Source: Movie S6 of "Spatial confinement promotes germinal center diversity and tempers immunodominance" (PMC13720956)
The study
GCs are clusters of motile, proliferating B cells in lymph nodes. The authors perturb Gα13 signalling, a pathway implicated in positioning these cells, and examine B cell movement and the antibody response.

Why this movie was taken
It is one of three replicate movies of the Gα13-deleted condition, with three control movies for comparison. It shows a live explanted popliteal lymph node from a Gna13fl/fl Cre-ERT2(S1pr2) Rosa26(Ai14/+) mouse, imaged by multiphoton microscopy 19 days after NP-KLH immunization. Tamoxifen on days 15 and 17 deleted Gna13 and switched on tdTomato (Ai14, orange) in GC B cells. GCs are identified as tight clusters of orange cells; green is second harmonic signal. Gray spheres mark cells tracked outside or near GC borders, with gray lines trailing the past 350 s; static or low-displacement cells were filtered out of tracking. Yellow marks tracks picked out by the authors' scoring. Single panel; 65 µm stacks every 38 s for 45 min; clock in min:sec; scale bar 50 µm.

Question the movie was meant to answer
How do labelled B cells outside and near the GCs move when Gα13 is deleted, and where do they go?

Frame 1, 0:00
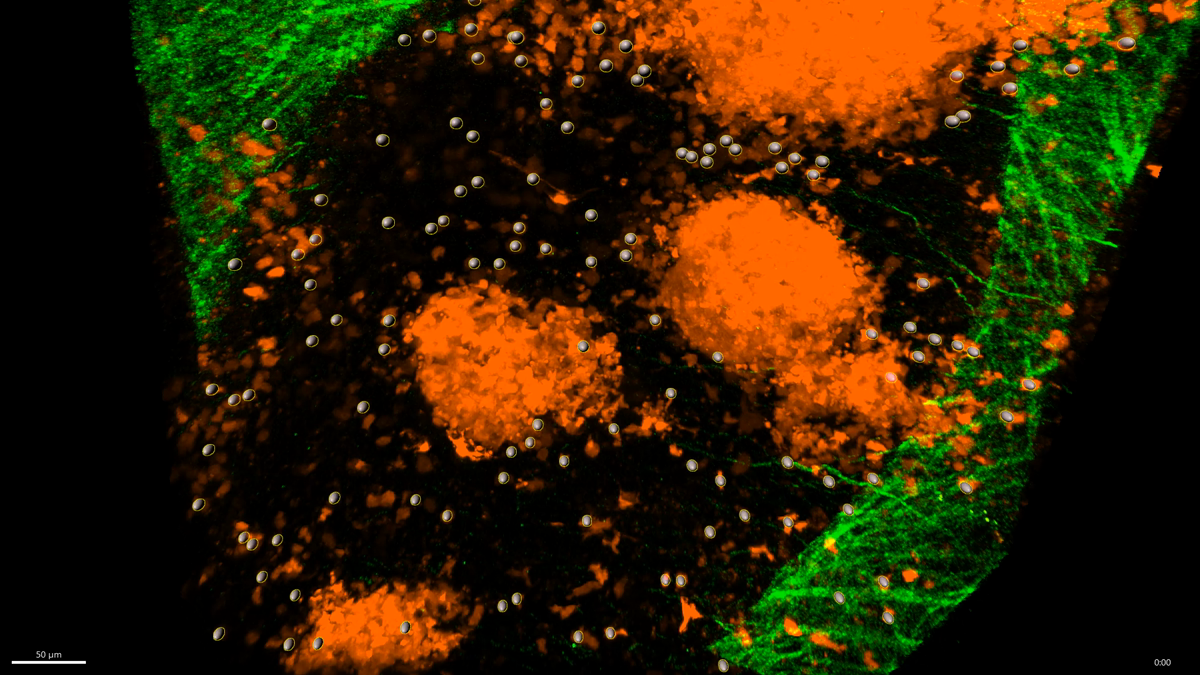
Germinal centers hold fast-moving B cells together, although each cell could crawl away within minutes. From other work, follicular dendritic cells and CXCL13 help organise the GC, while S1PR2, sensing S1P that is low inside and higher outside, signals through Gα13 and ARHGEF1 to RhoA, restraining migration and turning cells back at the edge. Here Gna13 has been deleted in S1pr2-expressing cells, with tdTomato marking them and their progeny, so the movie probes whether cells lacking this brake wander in the surrounding follicle, leave, or re-enter.

At the start, GC B cells still form several dense tdTomato clusters, so loss of Gα13 has not dissolved the GCs four days after the first tamoxifen dose. Many labelled cells also lie between clusters and alongside the second-harmonic collagen, probably the capsule. Some border zones look loose, especially where scattered cells line the gap between two GCs. This fits weakened confinement, but controls are needed, since memory B cells and plasma cells also leave GCs normally, and S1pr2-driven Cre can label T follicular helper cells. The elongated cell with long processes between clusters may not be a B cell. Tracked cells have no trails yet, so direction and origin remain unknown; those overlying clusters may lie at another depth.

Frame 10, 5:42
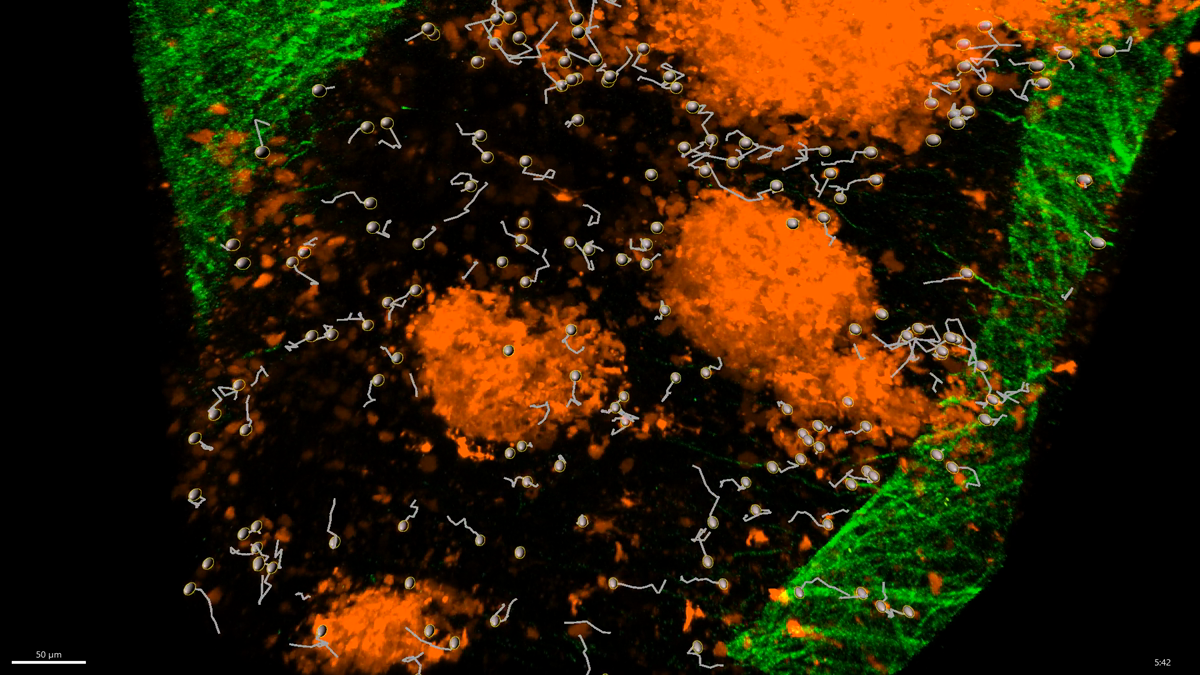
Over nearly six minutes, labelled cells outside the GCs crawl actively but mostly meander. Many cover 20-50 µm of path, roughly 4-8 µm/min, with frequent turns and no shared heading. This suggests persistent random migration through the follicle rather than one strong chemoattractant pull, although the filtering favours motile cells.

In the gap between the two neighbouring GCs, cells move mainly sideways near both borders. One approaches the lower GC, skims its edge, then stalls just outside it, so reaching the border did not lead to visible entry. Beside that GC's loose extension, other cells turn in the narrow space next to the collagen, and one lone cell moves steadily toward it.

The GCs themselves keep their size and outline, so any exchange is small compared with the resident population. No track clearly shows exit or entry, and none is yet marked yellow. Gα13 loss is therefore compatible with free roaming, but only the controls can show whether it increases it. The branched cell near the lower collagen stays put, so it is probably not a migrating B cell.

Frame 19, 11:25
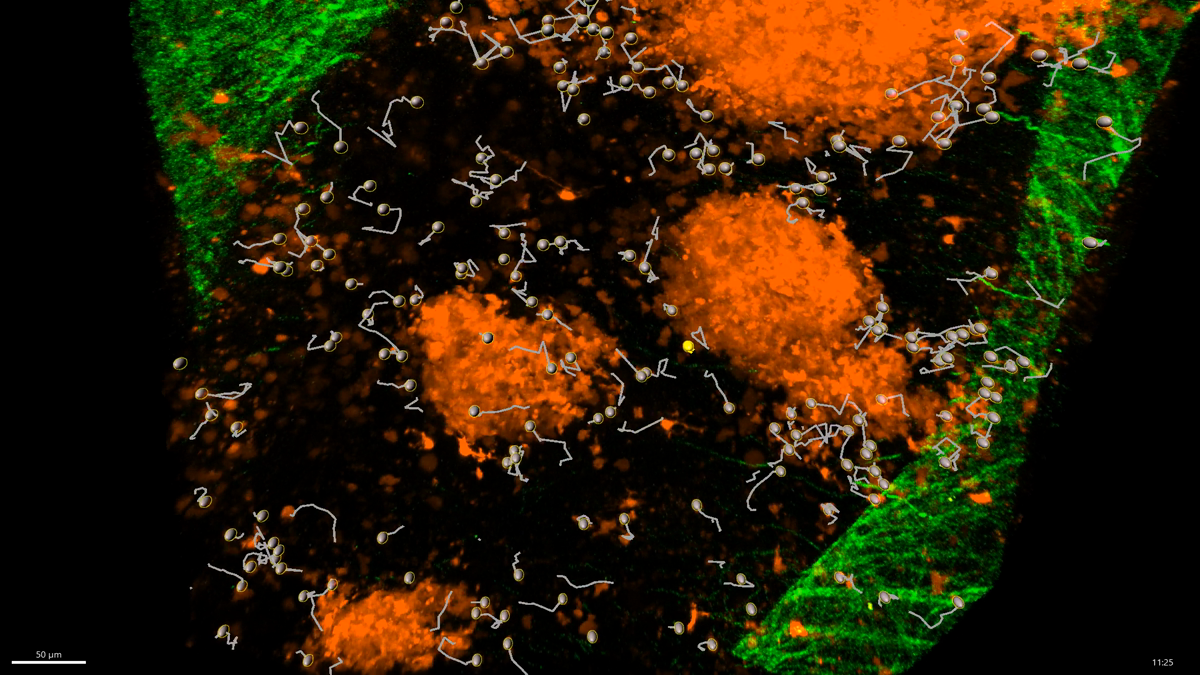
Labelled cells keep circulating around the GCs, and the borders behave as places where they pause, skim and turn rather than cross freely. The two cells at the top of the middle GC linger there. One just outside its lower margin hovers for several minutes, then crawls about 15-20 µm further away in the last minute or so, but its origin inside was never seen.

The first yellow track, the authors' mark for a cell scored as trafficking from one GC to another, appears at 8:53 within about 10 µm of this GC's rim and moves only some 5 µm by 11:25. It might be a cell that has just emerged, or one pausing before a move; its path cannot yet tell. Elsewhere, a cell travels inward across the edge of the upper GC, and others cross the face of the left-hand GC, but in projection they may be passing above or below.

Short, mixed-heading paths still suggest local wandering without a shared attractant pull. The upper and middle GCs remain compact, perhaps because attractant and adhesive cues still retain most cells. The left-hand GC has lost about a fifth of its labelled signal since 0:00. The capsule collagen is also shrinking from view, so tissue sliding through the imaged depth explains this better than mass emigration.

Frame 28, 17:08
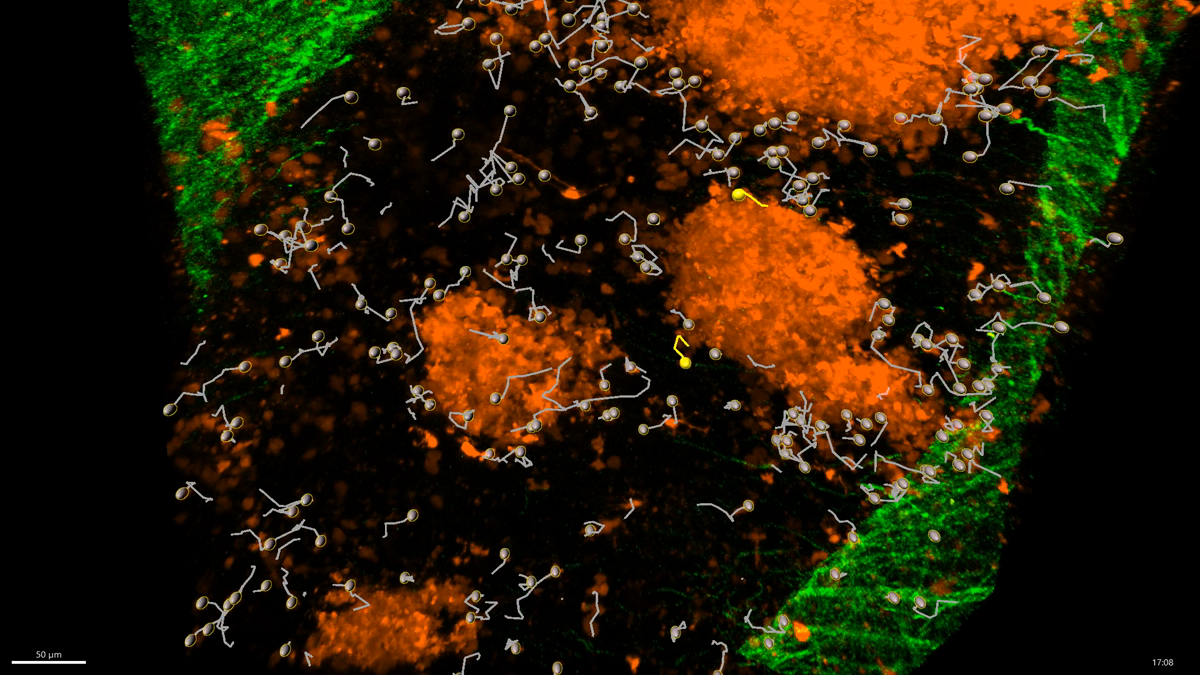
The middle GC's edge again acts as a zone where cells hesitate and change course, now shown by two scored cells. The first, which had looked stalled, starts crawling: it slides along the lower margin, reverses around 14-15 min and ends about 12 µm from where it was at 11:25, now some 10-15 µm clear of the rim.

The second scored track starts at 13:19 over the labelled rim of the upper margin, a few micrometres inside the outline. That cell covers about 25 µm along and outward over two and a half minutes (near 10 µm/min), reaches the outside of the edge, then pauses. It looks like a cell emerging, but in projection it could also have lain above or below the GC, so exit is suggested rather than shown.

A third cell, not scored, loops in the gap beside the middle GC and then runs about 45 µm onto the loose flank of the left-hand GC between 12:03 and 14:35 (near 17 µm/min). Another runs roughly 50 µm from beside the middle GC across its loose extension toward the collagen, perhaps above or below it.

Stop-and-go bursts with reversals fit amoeboid searching. Gα13-deficient cells can therefore linger at a boundary, probably held by remaining attractant or adhesive cues, yet also cross a gap between GCs within minutes. The upper and middle GCs stay compact.

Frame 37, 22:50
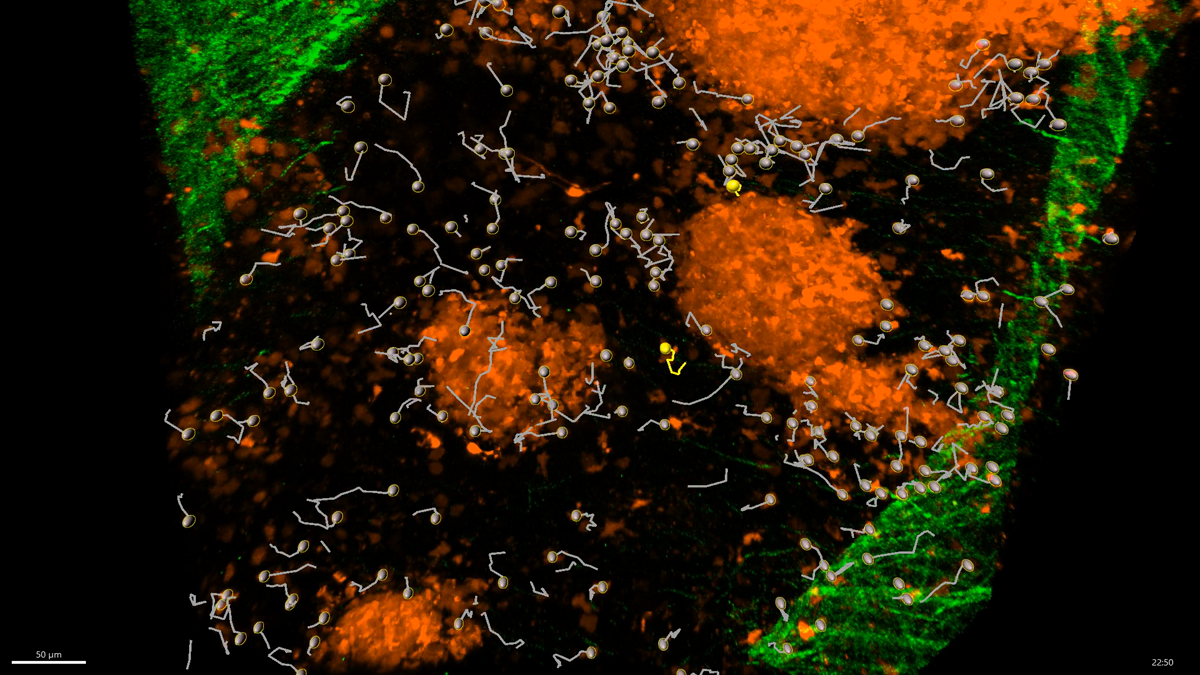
The boundary cells now behave in different ways, with no shared direction. The first scored cell hooks around outside the middle GC, then moves about 18 µm further into the gap toward the left-hand GC, ending roughly 25 µm from the rim it started beside. This revives the idea that it is leaving, though slowly. The second stays within roughly 10 µm, now sitting just off the upper margin; it neither re-enters nor departs.

Other traffic runs inward. One cell arcs about 45 µm toward the middle GC's lower margin within roughly four minutes (near 12 µm/min), then stalls there. Another travels some 35 µm onto the edge of the upper GC, perhaps entering or passing at another depth.

Gα13-deficient cells can thus still run quickly and approach a GC, so deletion has not crippled motility; pausing at the rim probably reflects remaining chemokine, adhesive or crowding cues. Whether these cells approach or linger more than normal needs the controls. The upper and middle GCs remain compact. The left-hand GC has lost nearly half its labelled signal since 0:00, more likely by drifting out of the imaged depth, as the shrinking collagen suggests, than by losing its cells.

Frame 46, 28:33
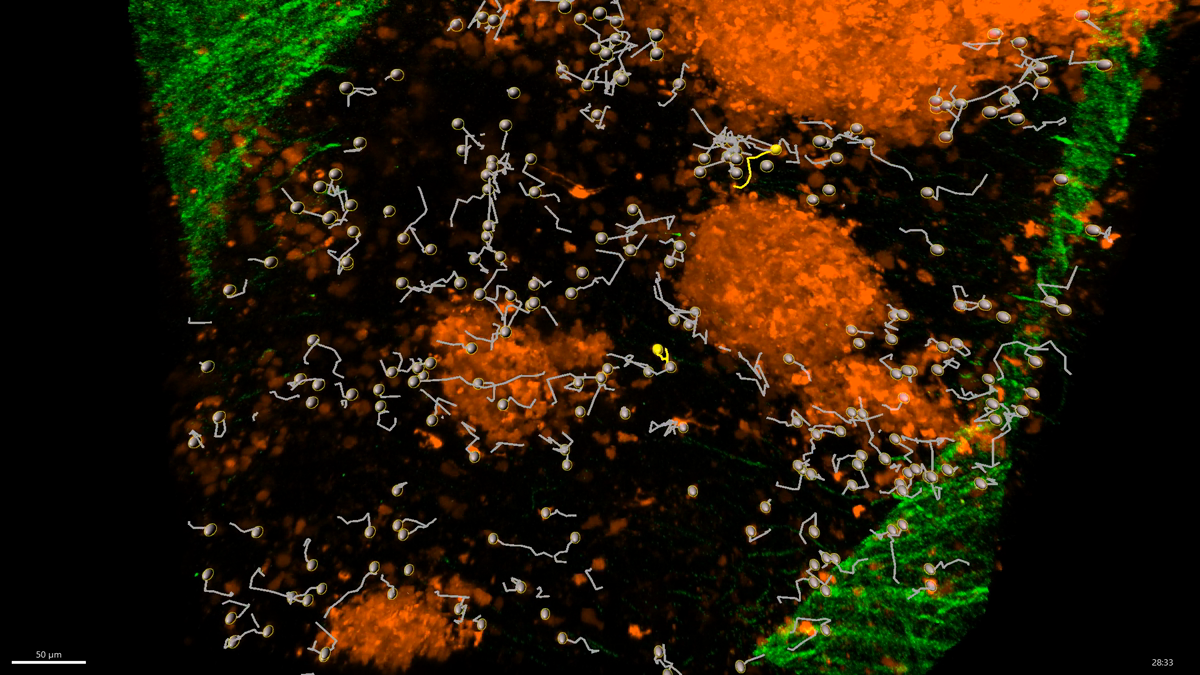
One scored cell now leaves the middle GC's rim and crosses to a neighbouring GC. The cell on the upper margin creeps for about two minutes, then swings up through the gap and turns along the underside of the upper GC. It covers roughly 40 µm, putting it more than 30 µm from the middle GC and within about 20 µm of the upper one. This is the clearest outward travel so far, and it suggests that a Gα13-deficient cell can pass from one GC's surroundings to another's. Whether it began inside the middle GC is uncertain, and it has not entered the upper one.

The first scored cell, by contrast, loops within about 13 µm, but each loop leaves it a little further out, now roughly 35 µm from the middle GC. Its departure is slow and stepwise rather than cancelled.

Between the GCs and the collagen, several cells run about 40 µm inward while another moves outward. Such opposing paths argue against one dominant attractant and fit local search, with occasional straight runs carrying cells between GCs. The upper and middle GCs stay compact, so most of their residents probably still respond to retaining cues, whereas the left-hand GC keeps fading from the imaged depth.

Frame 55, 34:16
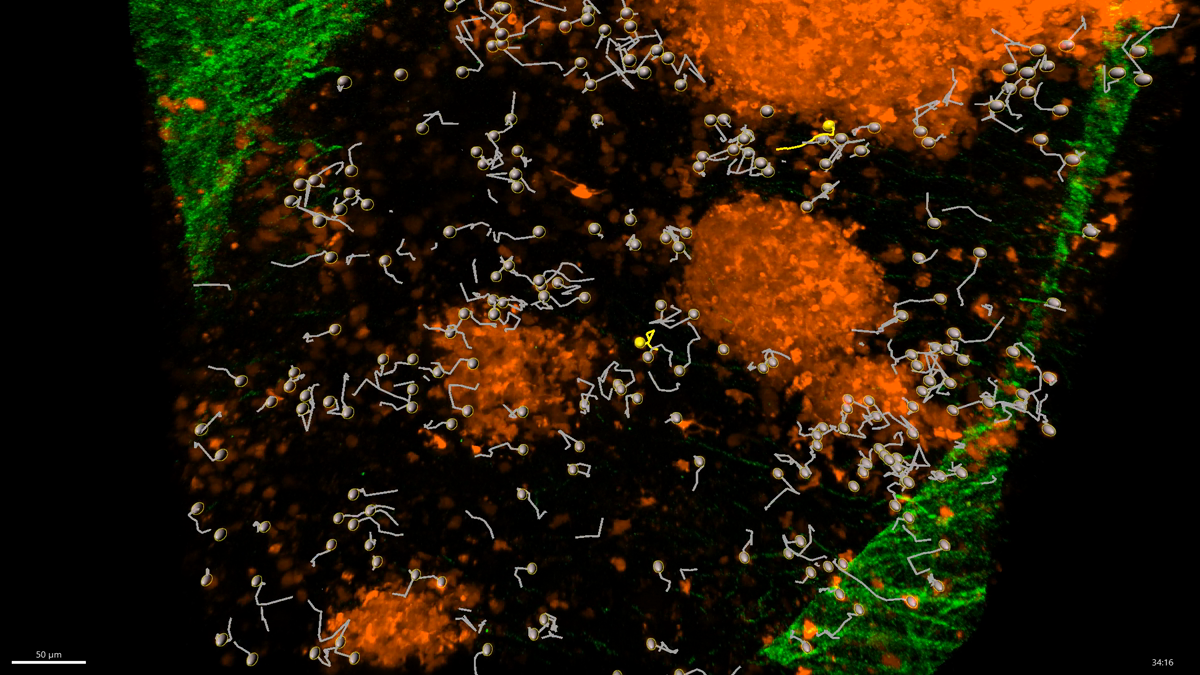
The cell that crossed from the middle GC's rim now explores the border of the upper GC. It crawls about 40 µm along the underside in just under six minutes (roughly 7 µm/min), first parallel to the edge, then bending inward in the last minute or so, and ends at the margin. A cell sliding along a border before turning in is probably sampling local attractant and adhesive cues. It may be about to enter, but it has not yet moved deep into the GC.

The first scored cell makes a short excursion and largely reverses, ending some 13 µm further into the gap toward the left-hand GC and nearly 40 µm from the middle GC. Its departure is halting but keeps the same net direction.

Beside the middle GC, another cell lingers at the margin, then moves roughly 30 µm toward the collagen, though its origin inside is not shown. The upper and middle GCs stay compact. The left-hand GC looks sparse throughout, with less than half its starting signal; since the capsule collagen has shrunk even more, drift in depth explains this better than emigration.

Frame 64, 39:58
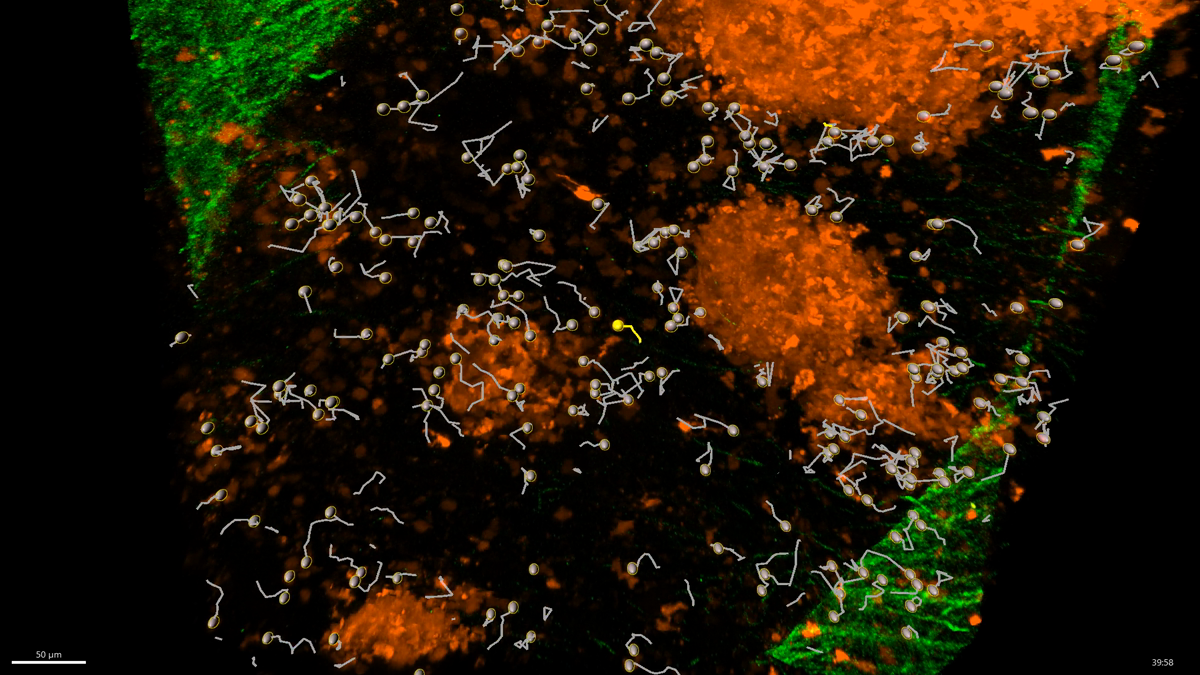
The two scored cells now part company. The cell that crossed from the middle GC's rim hovers at the upper GC's fringe until 37:26, and its track then ends there, without having moved into the dense part. Another tracked cell crowds against it in the last minute or so, so the two may have been confused. The cell may have slipped in among the residents, but it could equally have left the imaged depth or been lost by tracking; entry is suggested rather than shown.

The first scored cell holds its heading: it creeps nearly 20 µm further across the gap toward the left-hand GC, at only about 3 µm/min, without reversing. It is now about 50 µm from the middle GC, which makes departure from that GC's surroundings convincing, though its origin inside remains unseen.

Between the middle GC and the collagen, another cell arcs roughly 35 µm, first along the gap and then back away from the collagen, so the capsule side shows no steady pull. Gα13-deficient cells thus still wander with occasional persistent runs. The upper and middle GCs hold their outlines, consistent with residual retention of most residents, while the left-hand GC is now faint and loose in this depth.

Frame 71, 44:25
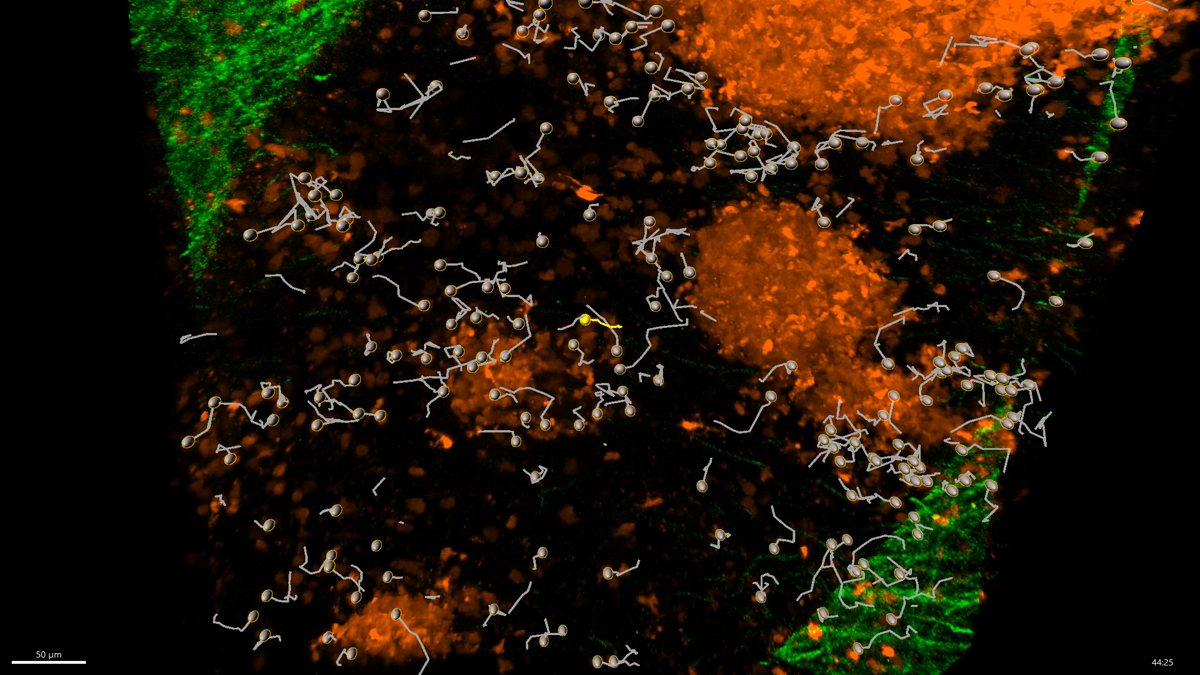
The first scored cell completes its move away from the middle GC with a directed run: it crawls another 23 µm or so across the gap toward the left-hand GC at about 5 µm/min, without reversing. It ends roughly 70 µm from the middle GC, over ground that the left-hand GC filled at 0:00 but where only scattered labelled cells remain in view. This looks like the fastest stage of a slow, stepwise transfer, in which local loops gave way to persistent migration. Whether it started inside the middle GC, and whether it has really joined the other, is not shown.

It is not alone. An unscored cell runs about 45 µm from near the middle GC's rim toward the left-hand GC's loose flank, while a neighbour moves the opposite way. Other cells approach GCs: one slides along the middle GC's capsule side and turns into the notch beside its loose extension, another covers roughly 35 µm toward the lower margin, and a third steps inward over the upper GC's edge and stalls, perhaps at another depth. The second scored track does not resume.

Over 45 minutes, Gα13-deficient cells roam between GCs and revisit their borders, while the upper and middle GCs stay compact. Weakened confinement probably shows as slow exchange rather than dispersal; only the controls can establish that it is increased.

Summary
GC B cells are intrinsically motile, so a GC persists only while cues hold or turn back its residents. In other work, Gα13 signalling through ARHGEF1 inhibits migration and confines GC B cells (PMC11362015), while follicular dendritic cells and chemokine support retention. Here, four days after the first tamoxifen dose, Gna13-deleted cells still form dense GCs, with many labelled cells around them. From 0:00 to 44:25, outside cells crawl in stop-and-go bursts (median about 4.5 µm/min) without a shared heading, often pausing or turning at GC borders. One scored cell appears beside the middle GC at 8:53, then from about 14:35 works outward in loops and short runs: roughly 25 µm from the rim at 22:50, 35 µm at 28:33 and 70 µm at 44:25, when it lies over the left-hand GC's starting territory. A second appears at 13:19 over the middle GC's upper rim, moves off it by 15:51, crosses to the upper GC's surroundings by 28:33 and explores its border until its track ends at 37:26. The upper and middle GCs stay compact. The left-hand GC fades from the start.

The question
Labelled cells outside GCs wander through the follicle in mixed directions, approach and leave borders, and sometimes pass from one GC's surroundings to another's. Yellow marks cells the authors scored as trafficking between GCs; unscored cells make similar crossings (12:03 to 14:35; 39:58 to 44:25). Against a small rightward tissue drift, the first cell's leftward travel is real migration. Neither scored cell was seen deep inside either GC, so exit and entry are suggested, not shown. The control movies support a Gα13 effect: none of the three contains a yellow track, whereas all three deleted movies do, and labelled cells or cell clumps outside GCs are about half as dense in controls (roughly 4-5 against 7-9 per 10,000 µm²). Median speeds differ less (about 3-4 against 4.5-6 µm/min), so more cells being outside is the clearer difference. Track filtering and imaged depth limit this comparison.

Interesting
1. The left-hand GC loses about three quarters of its labelled signal between 0:00 and 44:25, against 20-45% for the upper and middle GCs. It might be losing cells, but the capsule collagen on the far side nearly disappears too, so drift out of the imaged depth is more likely. Confidence in emigration is low. Deeper stacks, drift-corrected on collagen, with cell counts would test it.

2. Branched labelled cells between GCs keep their places for 45 minutes, apart from slow tissue drift. They are probably not migrating B cells, and could be macrophages that swallowed tdTomato-positive debris, since tingible body macrophages are non-migratory and capture fragments with processes (PMC7614509), or other Cre-active cells. I am fairly sure they are sessile, but unsure of identity. Staining for CD68, MerTK and B cell markers would tell.

3. Cells without Gα13 still hesitate and turn at borders, so another cue, such as CXCL13, adhesion or crowding, may act there. Confidence is moderate for the behaviour and low for the cause. Turning angles against distance from the border, with CXCR5 or integrin blockade and matched controls, would test it.

